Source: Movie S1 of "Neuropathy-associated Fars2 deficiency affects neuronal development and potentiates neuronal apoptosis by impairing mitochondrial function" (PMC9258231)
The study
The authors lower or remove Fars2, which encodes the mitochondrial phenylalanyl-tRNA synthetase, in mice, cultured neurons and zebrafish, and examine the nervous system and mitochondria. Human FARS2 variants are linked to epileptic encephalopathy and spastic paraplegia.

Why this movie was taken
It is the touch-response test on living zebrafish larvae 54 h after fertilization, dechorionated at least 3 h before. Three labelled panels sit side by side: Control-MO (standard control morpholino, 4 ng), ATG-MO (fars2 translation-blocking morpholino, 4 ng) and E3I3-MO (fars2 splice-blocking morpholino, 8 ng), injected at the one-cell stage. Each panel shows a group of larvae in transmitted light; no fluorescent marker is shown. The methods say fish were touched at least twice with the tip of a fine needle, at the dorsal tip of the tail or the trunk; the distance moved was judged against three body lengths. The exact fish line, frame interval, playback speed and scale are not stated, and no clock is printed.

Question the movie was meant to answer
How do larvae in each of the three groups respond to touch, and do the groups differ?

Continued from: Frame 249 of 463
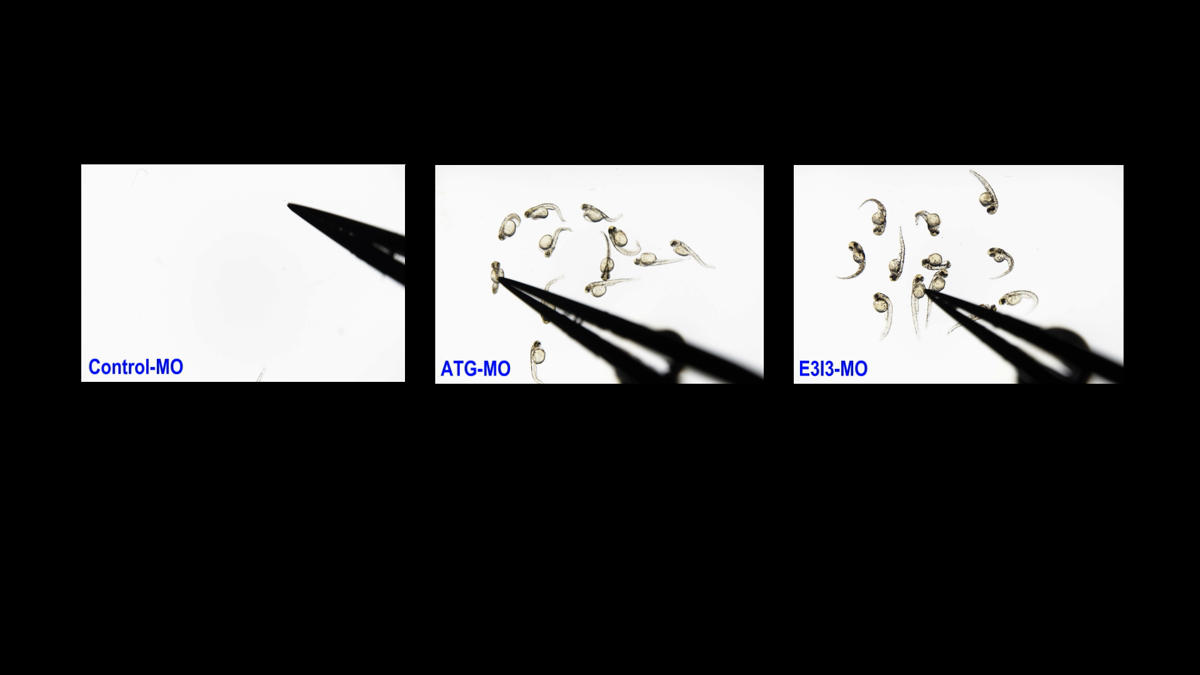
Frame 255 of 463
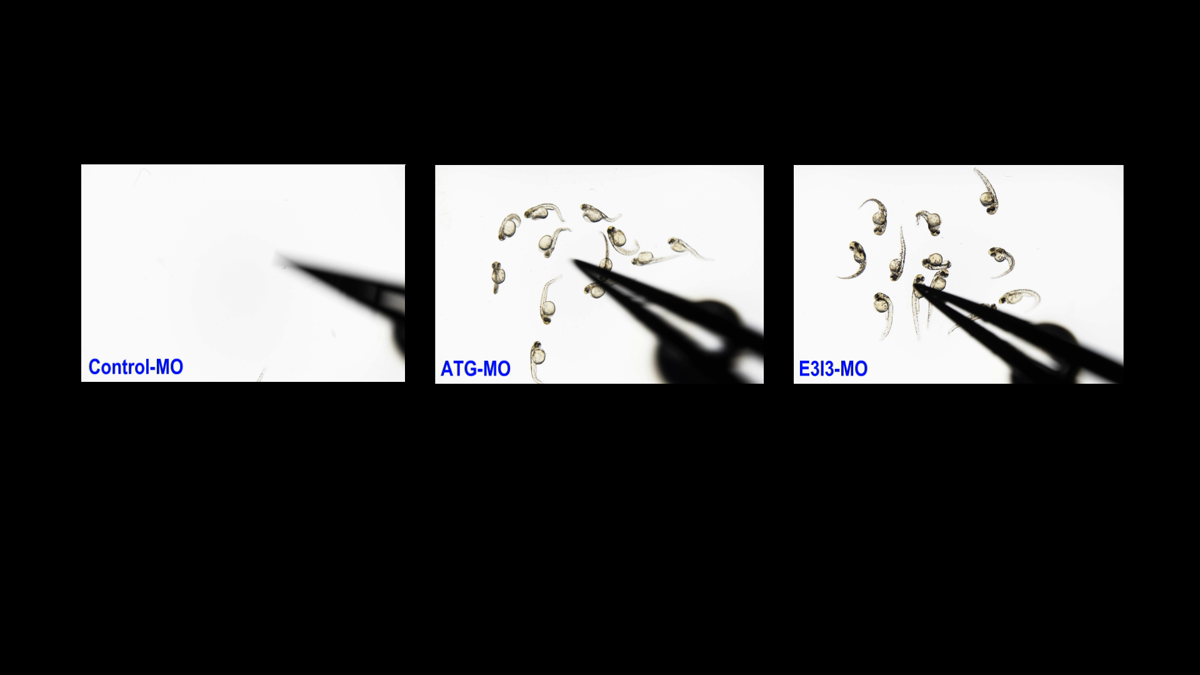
The touch circuits show no new clear motor response over these six frames, which mostly cover the needle moving between fish. The control needle lifts out of focus over an almost empty field, because nearly every control has already swum out of view. That emptiness is itself a result of sustained escape swimming, while both morphant groups still lie in place after repeated probing.

The ATG-MO larva just released lies compact and still close to where it was touched, so its bout did not continue into swimming once contact ended. The neighbour uncovered as the needle withdraws keeps its curved tail, and the needle now overlies two other larvae without a visible bend or displacement. It hides parts of both, so a small twitch could be missed.

The E3I3-MO larva at the tip holds its position under renewed contact. Six frames cannot distinguish failure from delay, since larvae in this group have responded late before.

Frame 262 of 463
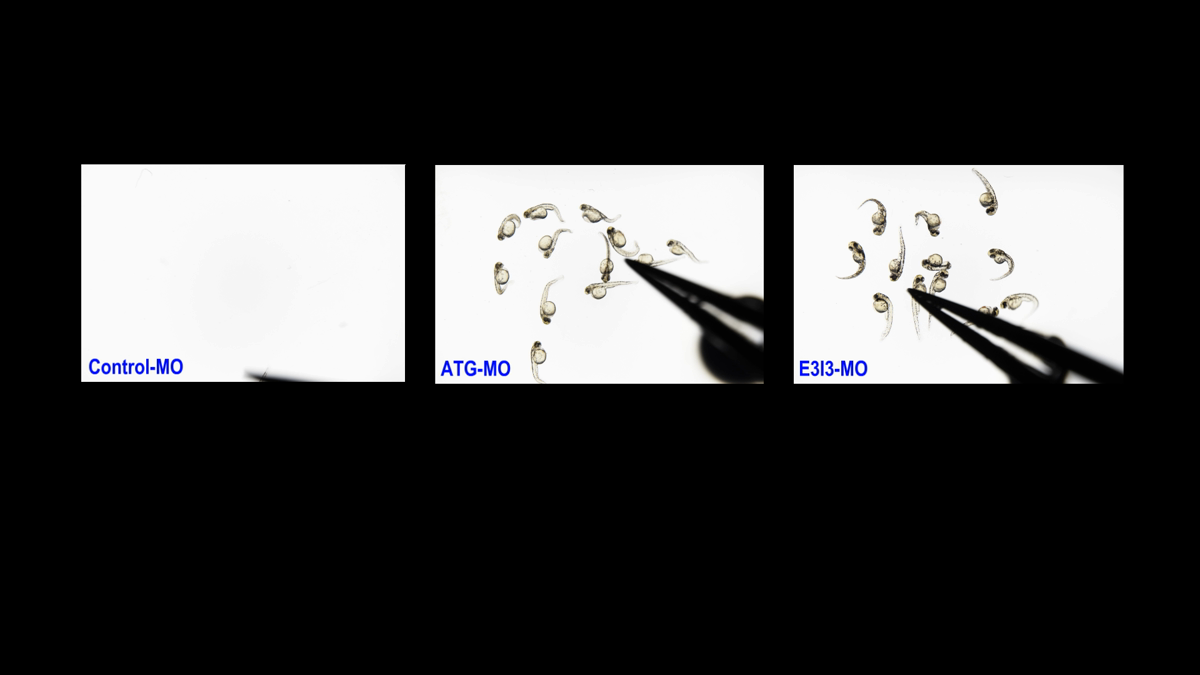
An ATG-MO larva makes a small movement after the needle has left it. The recently probed, compact fish rolls or re-bends, exposing more of its yolk side and refolding its tail, but stays where it was. With no needle nearby, this is probably its own contraction, either spontaneous or left over from the earlier touch, though stirred water could have turned it. Its muscle can still contract, then, but the contraction again produces no travel.

The two ATG-MO larvae that the needle hid are now exposed in place, one with an extended tail, so they show no lasting response to its passage. A third, now under the tip at the head end, also holds still.

The probed E3I3-MO larva remains in place as the needle slips beside its head. A neighbour near the shaft shifts slightly, most simply because it was nudged.

The needle now reaches the tail tip of the last visible control, which has not yet moved; contact is too recent to judge.

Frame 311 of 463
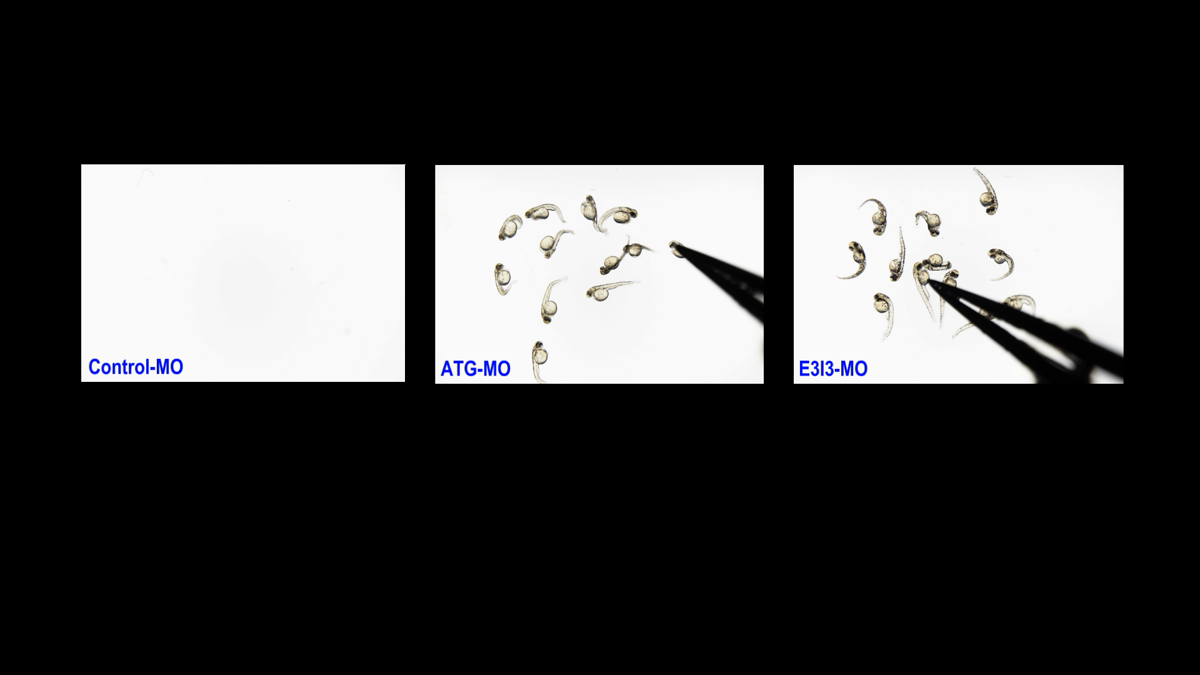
One ATG-MO touch response now spreads through a small cluster, yet still produces no escape. The probed larva, which has a straight tail, lies still through prolonged contact near its head and yolk, then folds and blurs. Neighbours the tip has not reached blur with it, one is still coiled head to tail in the next image, and about four fish settle reoriented, within roughly a body length of where they began. Its contraction is thus strong enough to strike or startle others, although some neighbours may have been knocked passively. A quick turn without travel again suggests that sustained or well-directed tail beating is missing. The needle then covers another larva's head and yolk, with no clear response yet.

The last control's tail tip stays at the edge of view after the needle withdraws, then disappears. It probably swam off, but the rest of its body is out of view, so the trigger and distance are unknown.

The probed E3I3-MO larva blurs twice under contact near its head and yolk. The first time it keeps its place; the second time it slips head-first past the tip, its tail smeared, and settles tilted only about a fifth of a body length on. The smeared tail suggests a feeble active bout, though the needle's push could add to it. A neighbour by the shaft briefly changes tail posture and recovers, a twitch, a nudge or a distorted view.

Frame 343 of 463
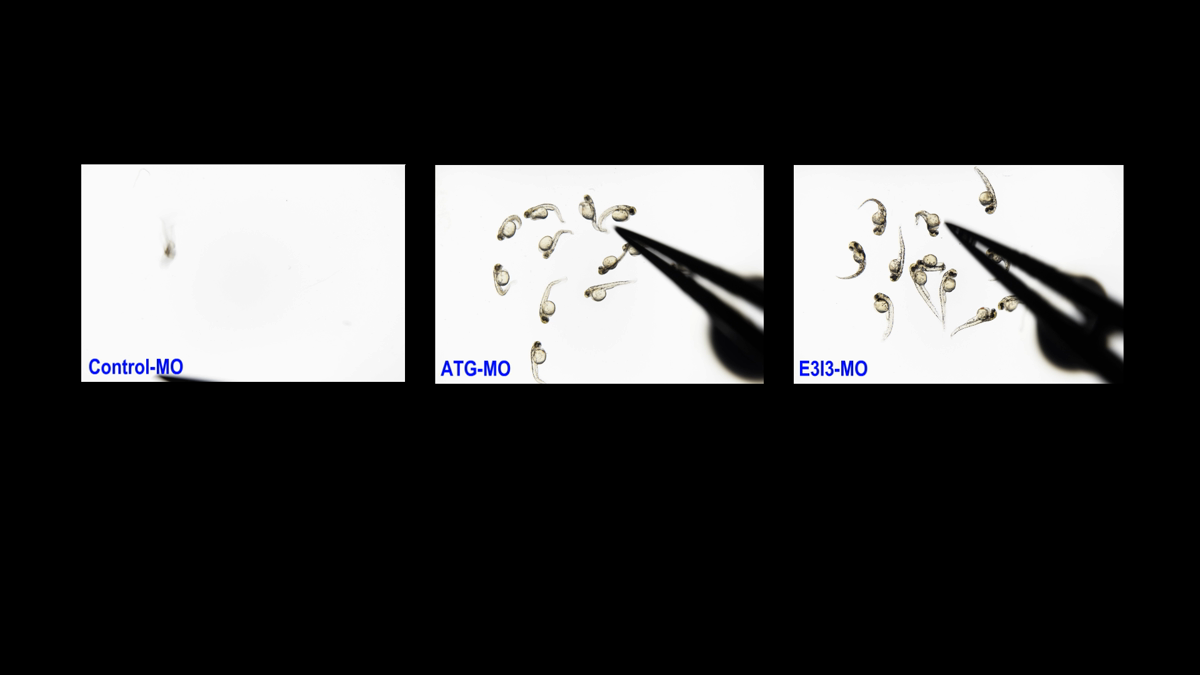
Swimming in the control group lasts well beyond a single turn. A blurred larva appears at one side of the empty field, and in the next two images a similar blurred fish is at the top and then toward the opposite side, each step covering a little over two body lengths. This is most simply one fish circling about five body lengths within roughly fourteen frames, although gaps between sightings leave its identity uncertain. It was already moving before the needle entered view, so the trigger was not seen. Spinal circuits and muscle are clearly sustaining repeated tail beats.

The ATG-MO larva ignores prolonged head contact, then shifts abruptly beside the needle and stops within about a body length, its body bent. The late, brief bout again suggests that touch reaches muscle without sustained propulsion, although a push could have contributed.

The E3I3-MO larva next probed slides only slightly under long contact, with no clear active response. The needle has now reached other larvae in both morphant groups, too recently to judge.

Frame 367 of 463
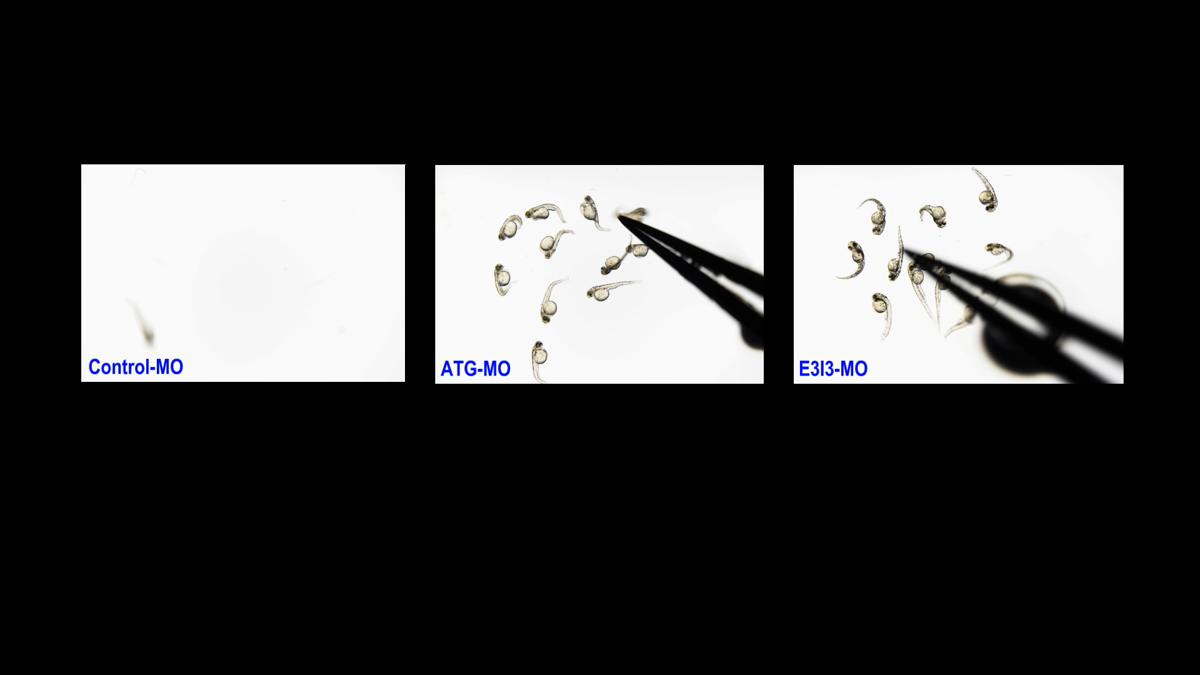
A control larva is still swimming hard, probably the same fish as before. It crosses the field, leaves view, returns, and then covers about two body lengths, from near the top to near the bottom, between two successive images, with its tail smeared. The needle has withdrawn by then, so spinal circuits keep driving muscle without continuing contact.

The ATG-MO larva lies still through prolonged contact near its head and yolk, then blurs beside the tip. The delay followed by a fast movement fits a late active response, but whether it travels is not yet visible.

The E3I3-MO larva pressed on its yolk pivots slightly and keeps its hooked tail once released, with no clear bout of its own. The fish beside the shaft are hidden or stretched by the instrument as it passes over them, so their apparent changes cannot be read as movement. The needle now reaches another E3I3-MO larva, with no response yet.

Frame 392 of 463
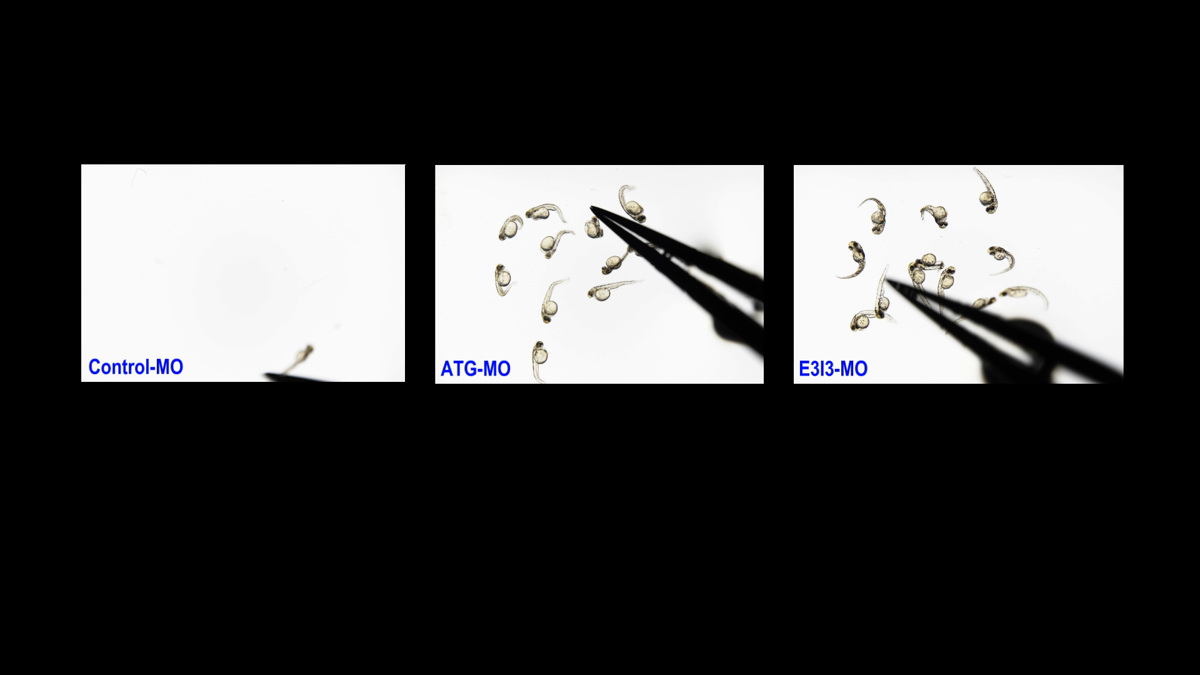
The touch circuit still reaches muscle in both morphant groups, but each bout ends almost at once. The ATG-MO larva that was blurred at the tip now lies with its body reversed, less than a body length away, so its late response did not become swimming. The needle then presses the next ATG-MO larva, which stays put at first and then turns into a compact posture beside the tip; pushing could contribute.

The E3I3-MO larva holds still under prolonged head contact, then moves head-first past the tip and stops against a neighbour after less than a body length. That neighbour swings round soon after, either struck or startled. The abrupt shift after stillness suggests its own contraction.

A control larva comes back into view head-first. Its leading end is already blurred at the edge before the needle appears, so it is probably swimming in by itself, but any touch outside the view would be missed. The needle then enters beside its tail.

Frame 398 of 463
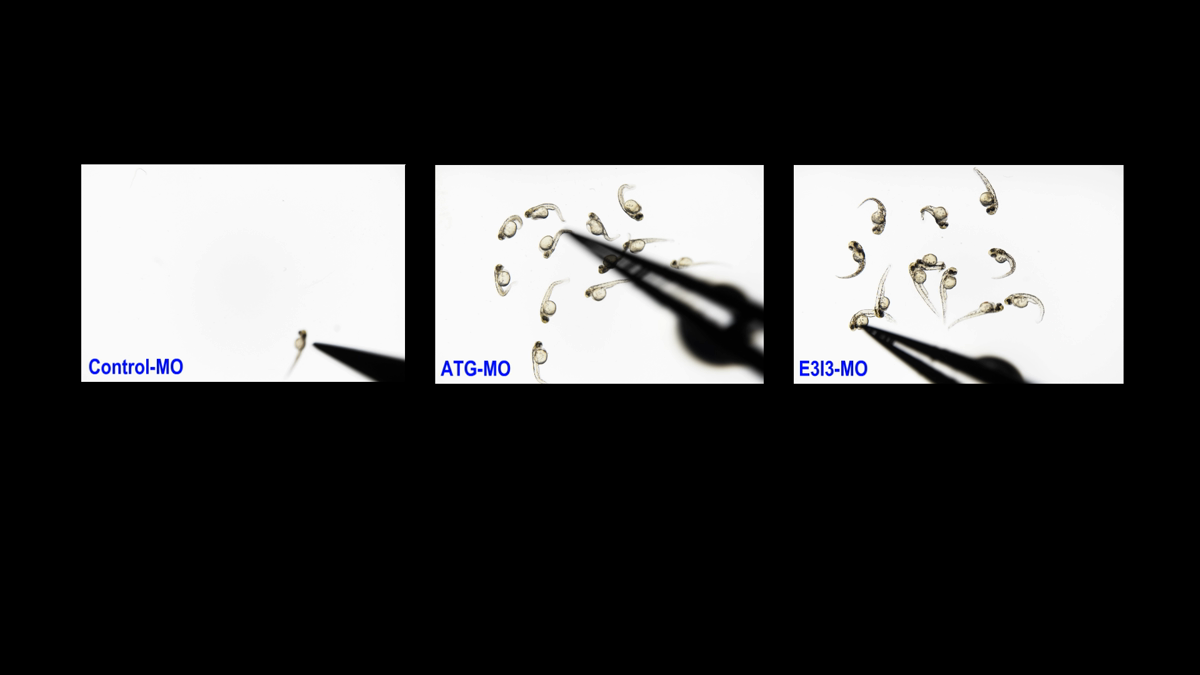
The touch circuits give no clear escape in any group over these six frames, which mostly cover the needle moving to new fish. The control larva has swung its body and come further into view, and now lies sharply outlined with the tip close beside its head and yolk. It may have turned itself or been nudged; its stillness is too brief to count as a failure to respond.

The ATG-MO larva just released has opened from its compact posture and extended its tail without leaving, so its muscle probably relaxed after the bend rather than starting a beat cycle. Two larvae uncovered by the shaft lie still with tails extended, so a hooked axis is not universal in this group. The needle now meets the tail of another, with no visible bend.

The E3I3-MO cluster holds together once released. A neighbour near the former shaft has shifted slightly, probably passively, and the larva newly touched near its head shows no clear reaction yet.

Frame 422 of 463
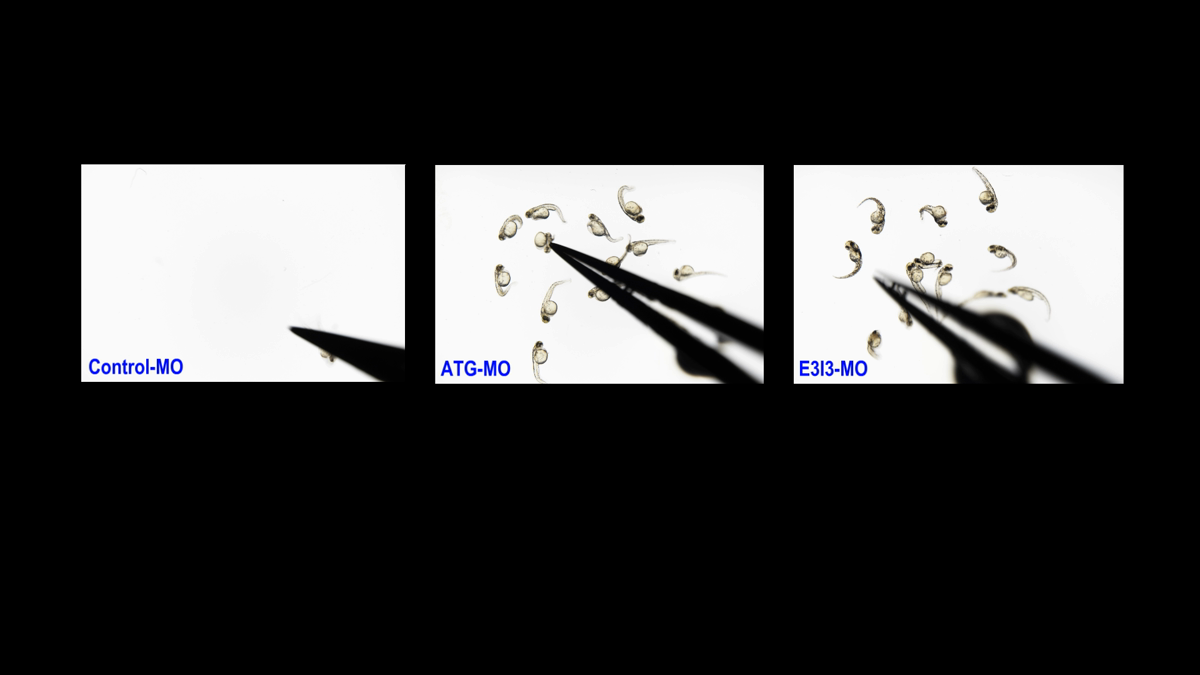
Touch triggers a fast joint bout in two E3I3-MO larvae, and this one lasts longer than most in the group without becoming an escape. The pair lies still under continued head contact, then both blur together and move off the tip. Over the next images one turns toward the cluster and back, and both are still changing place as the shaft comes over them, each about half a body length from where it began. Only one needed to sense the needle, since its movement could have struck or startled the other, and the moving needle may add to the later shifts. The late start fits touch reaching muscle; the short distance fits weak or poorly directed tail beating. Another larva looks stretched as the shaft passes, probably a passive or optical effect.

The ATG-MO larva touched on the tail and then the yolk keeps its place before ending compact, with its head turned beside the tip. It may have contracted or been rotated by the needle.

The control larva also folds into a compact posture under contact, then reappears beneath the shaft about half a body length away. Faint smears beside the needle show its tail already sweeping to and fro, so the fold was probably an escape bend, although no long swim has followed so far.

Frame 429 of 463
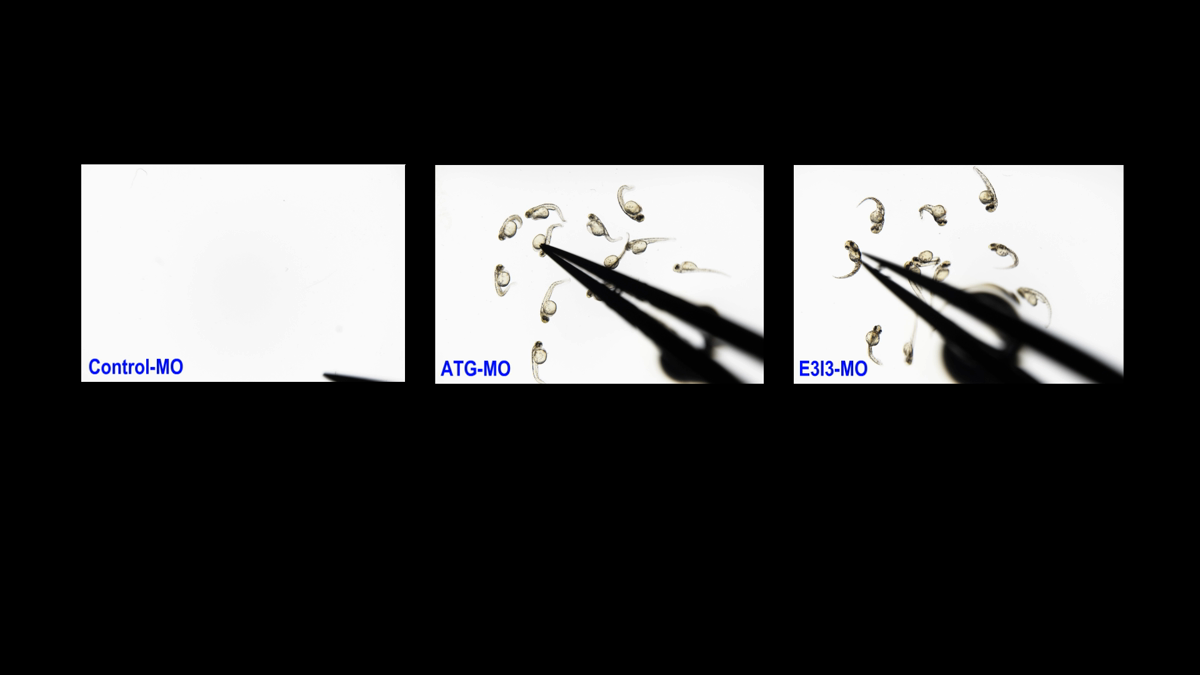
The last visible control larva carries its folded posture into a short swim. The tail that was sweeping under the needle now lies at the edge of view with the body already beyond it, so the fish has moved clear of the tip by roughly one to two body lengths. As the needle withdraws over an otherwise empty field, only a trace of that tail tip can be made out beside it. The bout carried the fish away from contact, but whether it has stopped is not yet clear.

The ATG-MO larva abruptly opens from its compact posture and extends its tail between two images, then holds still under the tip. This could be an active stroke, relaxation after a bend, or rotation by the needle; in any case, no sustained beat follows.

In the E3I3-MO pair, the bout has not quite ended: one fish shifts about half a body length further and now points its head away from the cluster, while its partner straightens a bent tail without travelling. The shaft sweeps close over the first, so a push could explain its shift, but the partner lies clear of it. The newly touched fish, contacted near its head and trunk, keeps its curved posture so far.

